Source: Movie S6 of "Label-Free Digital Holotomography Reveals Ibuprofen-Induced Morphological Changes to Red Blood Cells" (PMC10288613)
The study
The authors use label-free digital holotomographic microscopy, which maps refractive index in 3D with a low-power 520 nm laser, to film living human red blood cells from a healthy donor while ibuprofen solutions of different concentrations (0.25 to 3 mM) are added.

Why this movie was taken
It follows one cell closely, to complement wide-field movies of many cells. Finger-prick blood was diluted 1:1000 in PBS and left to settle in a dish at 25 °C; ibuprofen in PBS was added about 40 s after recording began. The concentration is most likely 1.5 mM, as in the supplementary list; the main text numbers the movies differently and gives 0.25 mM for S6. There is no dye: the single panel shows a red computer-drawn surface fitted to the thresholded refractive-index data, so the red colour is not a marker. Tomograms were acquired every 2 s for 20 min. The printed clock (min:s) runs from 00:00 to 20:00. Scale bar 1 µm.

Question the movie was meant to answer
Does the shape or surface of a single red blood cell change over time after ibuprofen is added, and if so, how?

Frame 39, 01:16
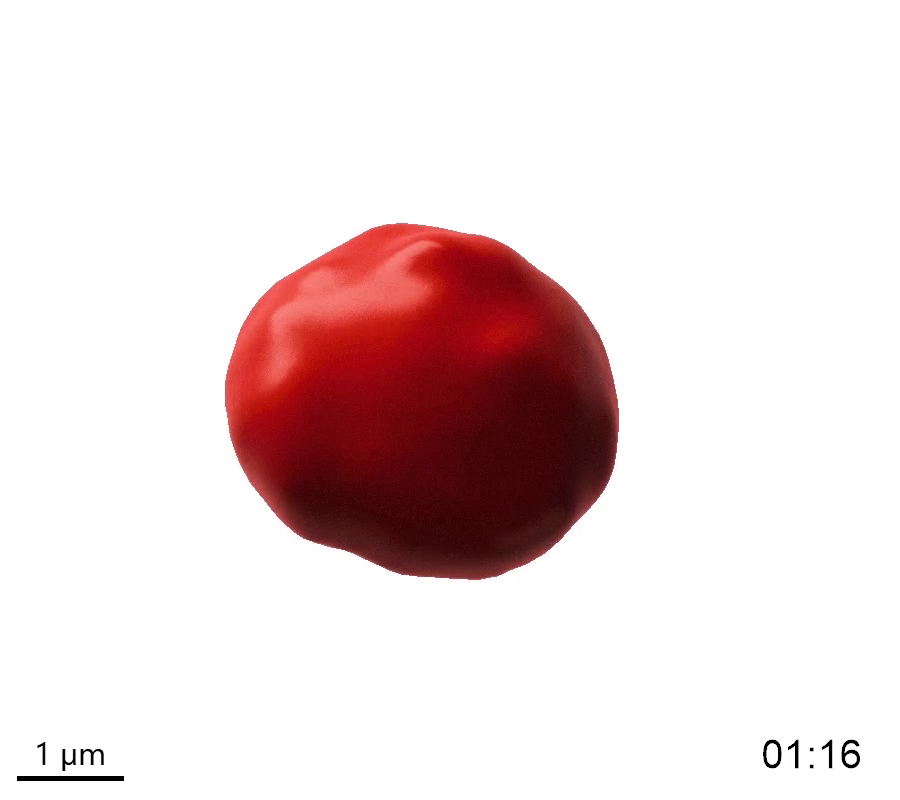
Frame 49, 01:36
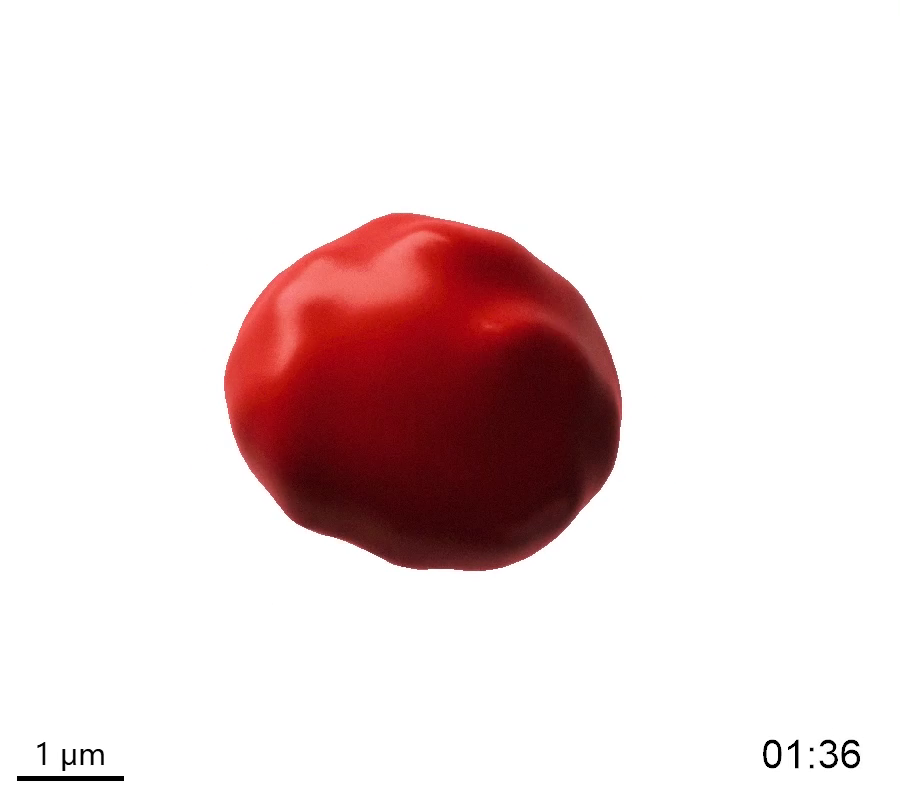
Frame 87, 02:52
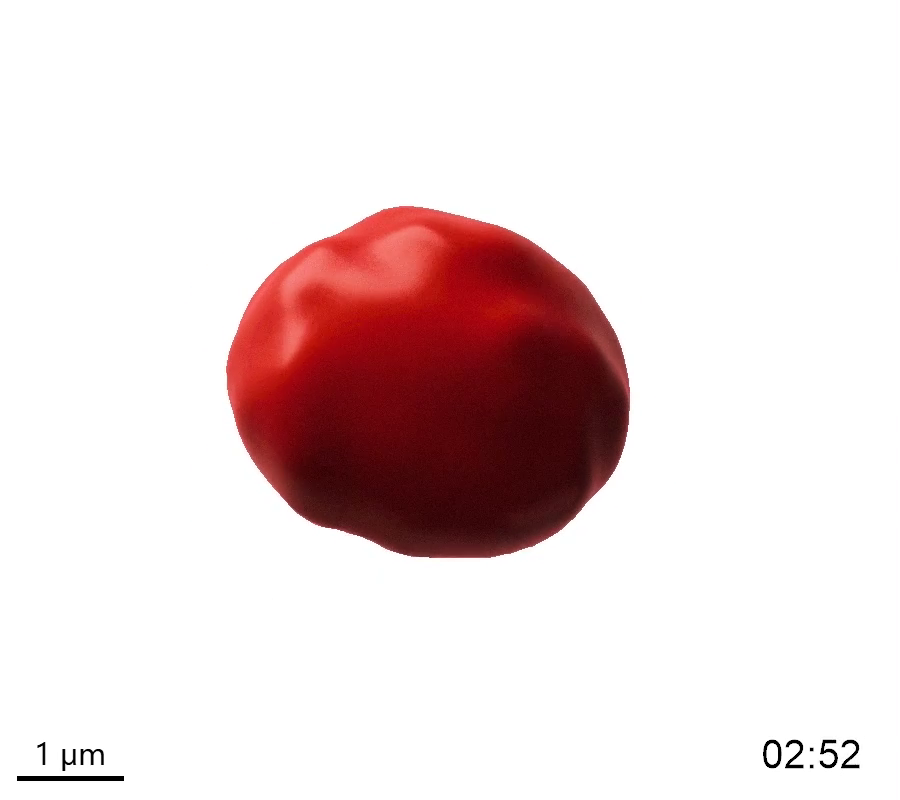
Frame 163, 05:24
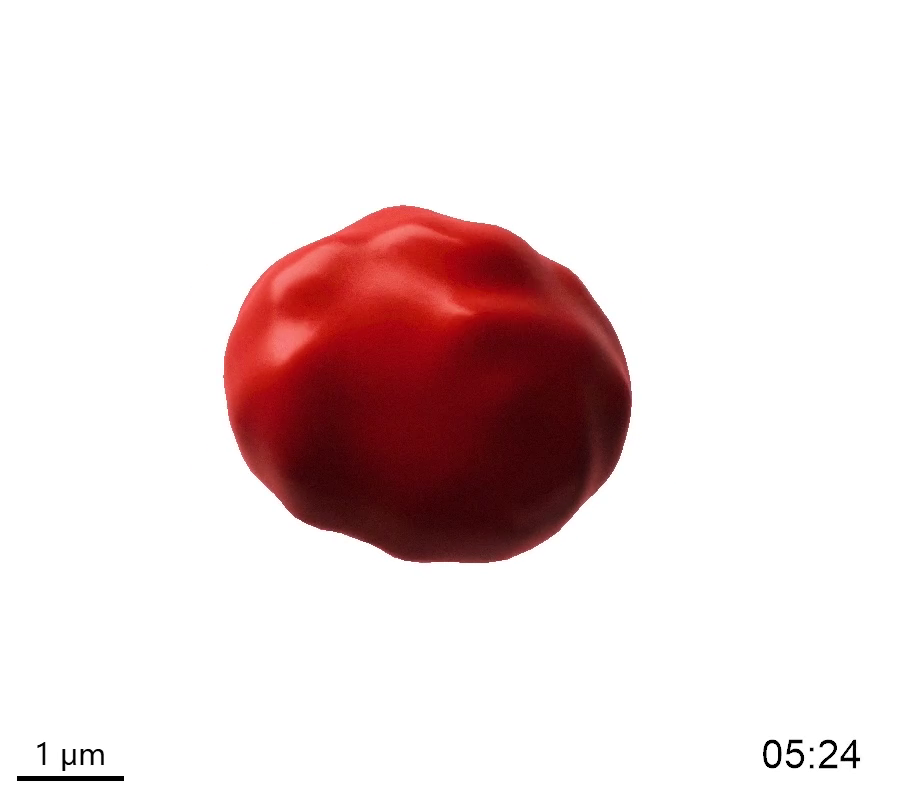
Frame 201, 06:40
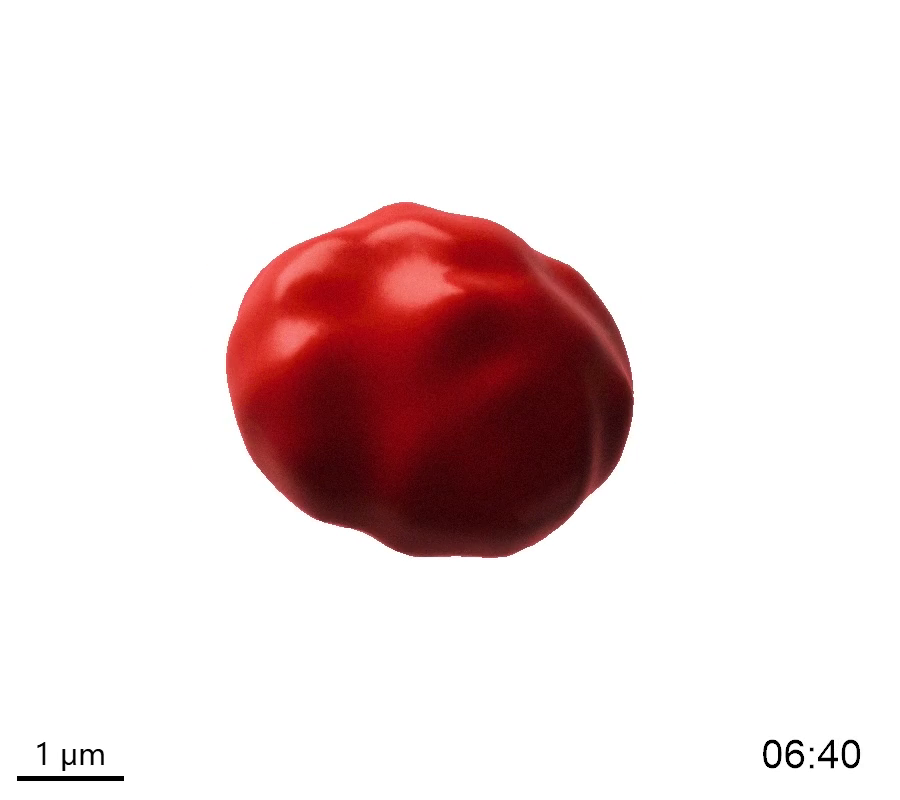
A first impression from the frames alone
Shape response overshoots: rounding in seconds, then partial de-rounding over about ten minutes while bumps become clearer. Frames: the discocyte becomes a rounded echinocyte between 00:40 and 00:52 and is smoothest and roundest near 01:12 to 01:16. From about 03:44 to 11:24 it lengthens by about a tenth while distinct bumps appear, then both changes level off. Established: in the standard series a near-sphere with small projections is more advanced than an ovoid with distinct spicules. Inference: the late bumps may be a partial step back from a peak, not further crenation. Candidate causes are dilution of a local high-dose plume, slow drug movement to the inner leaflet, or skeletal creep. The background asks only whether shape changes, so a response with two opposite phases on very different time scales is worth following up.

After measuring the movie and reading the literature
Red cell overshoots, then partly un-rounds after ibuprofen
After ibuprofen is added, one filmed red cell balls up within seconds to a nearly smooth sphere, then over about ten minutes becomes slightly less round and visibly bumpy again, a two-phase course that the source paper already plots and partly states; its cause is untested.

The cause of this behaviour could not be tested: no movie holds the drug constant and nothing shows where the drug is. The observation itself is right. Within about 15 seconds of the drug arriving, the biconcave cell becomes a nearly round body. It is roundest near 1.5 min (aspect ratio 1.14) and smoothest until about 3 min. From about 4 to 11 min it lengthens by 11%, its aspect ratio rises to 1.29 and its relief doubles; then all three stay flat. Rotation is not the reason, since the authors' 3D sphericity rises to 0.95 and falls to 0.91.

Other cells agree in part. In the unrendered wide fields, relative texture rises late in 12 of 12 cells at 1.5 mM and 11 of 11 at 3 mM; corrected for falling brightness, it rises in 10 of 12 and 11 of 11. Elongation is less general, 8 of 12 and 9 of 11, and projected area rises in only 8 of 12 and 6 of 11. The file si_008 is the main movie again and adds nothing.

A partial step back from a peak is the best reading, at about 0.65. Sphericity falls while surface-to-volume ratio rises at nearly constant volume in the one high-dose cell with 3D curves, and declines after its peak in five of six high-dose field curves. At 0.25 mM the same quantities move the same way until the cell is a disc. Two results count against a single shared path: at 0.25 mM apparent volume grows about 12% during recovery, while at 1.5 mM it falls slightly; and the peak itself is doubtful in size, because apparent haemoglobin content jumps by about 10% and apparent area drops by a quarter, neither plausible for an intact cell. Fine spicules are probably blurred away at the peak.

Among causes, dilution of a drop-cast plume is the simplest: 50 µL went onto 250 µL, and of two 1.5 mM fields the fast one overshot while the slow one hardly did. That is two fields with different starting shapes, and slow delivery would also blunt leaflet equilibration. Intrinsic creep is disfavoured only mildly, by cells that stayed crenated for hours at constant dose of another amphiphile.

Nothing measured here is new. The paper plots it for this cell (Fig 5G-J, S5D-F) and for fields (Fig S4), and quotes 0.95 then 0.91. I did not open Fig 4, Fig 8, S6 or S9 as pictures. What remains is a caution: persistent high-dose shapes are still stepping back, and mixing was not controlled. Perfusion with premixed drug would decide.

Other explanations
Causes of a real step back:
1. Slow drug movement to the inner leaflet, about 0.25. For: predicts fast crenation then slower partial reversal. Against: a small weak acid should cross in its neutral form in far less than ten minutes (general knowledge, not tested); drug location not measured.
2. Skeletal or membrane creep at constant dose, about 0.15. For: bumps settle and then stay still from about 12 min. Against: does not predict the full low-dose return to a disc; cells crenated by another amphiphile stayed unchanged for hours at constant dose.
Alternatives to a step back:
3. Optical or segmentation effect: sole cause about 0.1, contributor about 0.5. For: apparent Hb content of this cell jumps from about 29.7 to 32.8 pg within a minute and drifts back to about 29.8, and apparent area drops by about a quarter at once, neither plausible for a sealed cell; index brightness drifts down in 23/23 high-dose cells. Against as sole cause: bright spots emerge in the unrendered fields and absolute texture rises in 21/23 cells.
4. Rotation or tilt, under 0.03: the 3D sphericity curve excludes it as main cause.
5. Progressive further crenation, about 0.1: bumps do grow, which it predicts, but sphericity falls, which it does not.

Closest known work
Nearest: the source, PMC10288613 (opened). Same cell, same two-phase curve, plotted and partly stated. Left as new: nothing measured; only the reading as a partial reversal and the caution about drop-cast mixing.
PMC10290115 (opened, passages): a charged amphiphile makes red cells echinocytes, and reducing how much is bound returns them to discocyte-like shapes. Same: crenation tracks bound amphiphile. Differs: light-driven, and no change for hours at constant dose.
PMC11854928 (opened, passages): saponin gives dose-graded echino-, stomato- and spherocytic forms; no single-cell partial reversal in the passages read.
PMC12651043 (not opened, abstract in search only): minocycline echinocytes largely reversed by albumin washing.
Sheetz and Singer 1974/1976: seen only as references in PMC10290115, not found in the open collection; a lead, not a test.

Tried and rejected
Si_008 as a replicate: identical frames. Checks gave no usable measurements; a check replaced them. A check stopped partway through the 0.25 mM movie; its later frames were sampled in a check. Threshold 80 clips the cell. Projected area as a repeat measure: mixed (8/12 and 6/11 up), and the fixed threshold is biased as brightness falls. Relative texture alone: inflated by falling brightness, so absolute counts are given. At 0.5 mM texture is confounded by the returning dimple. The scale bar was counted as a 'cell' (aspect ratio 3.05) and removed. Rotation rejected from the 3D curves. Ten literature searches gave no closer open paper.

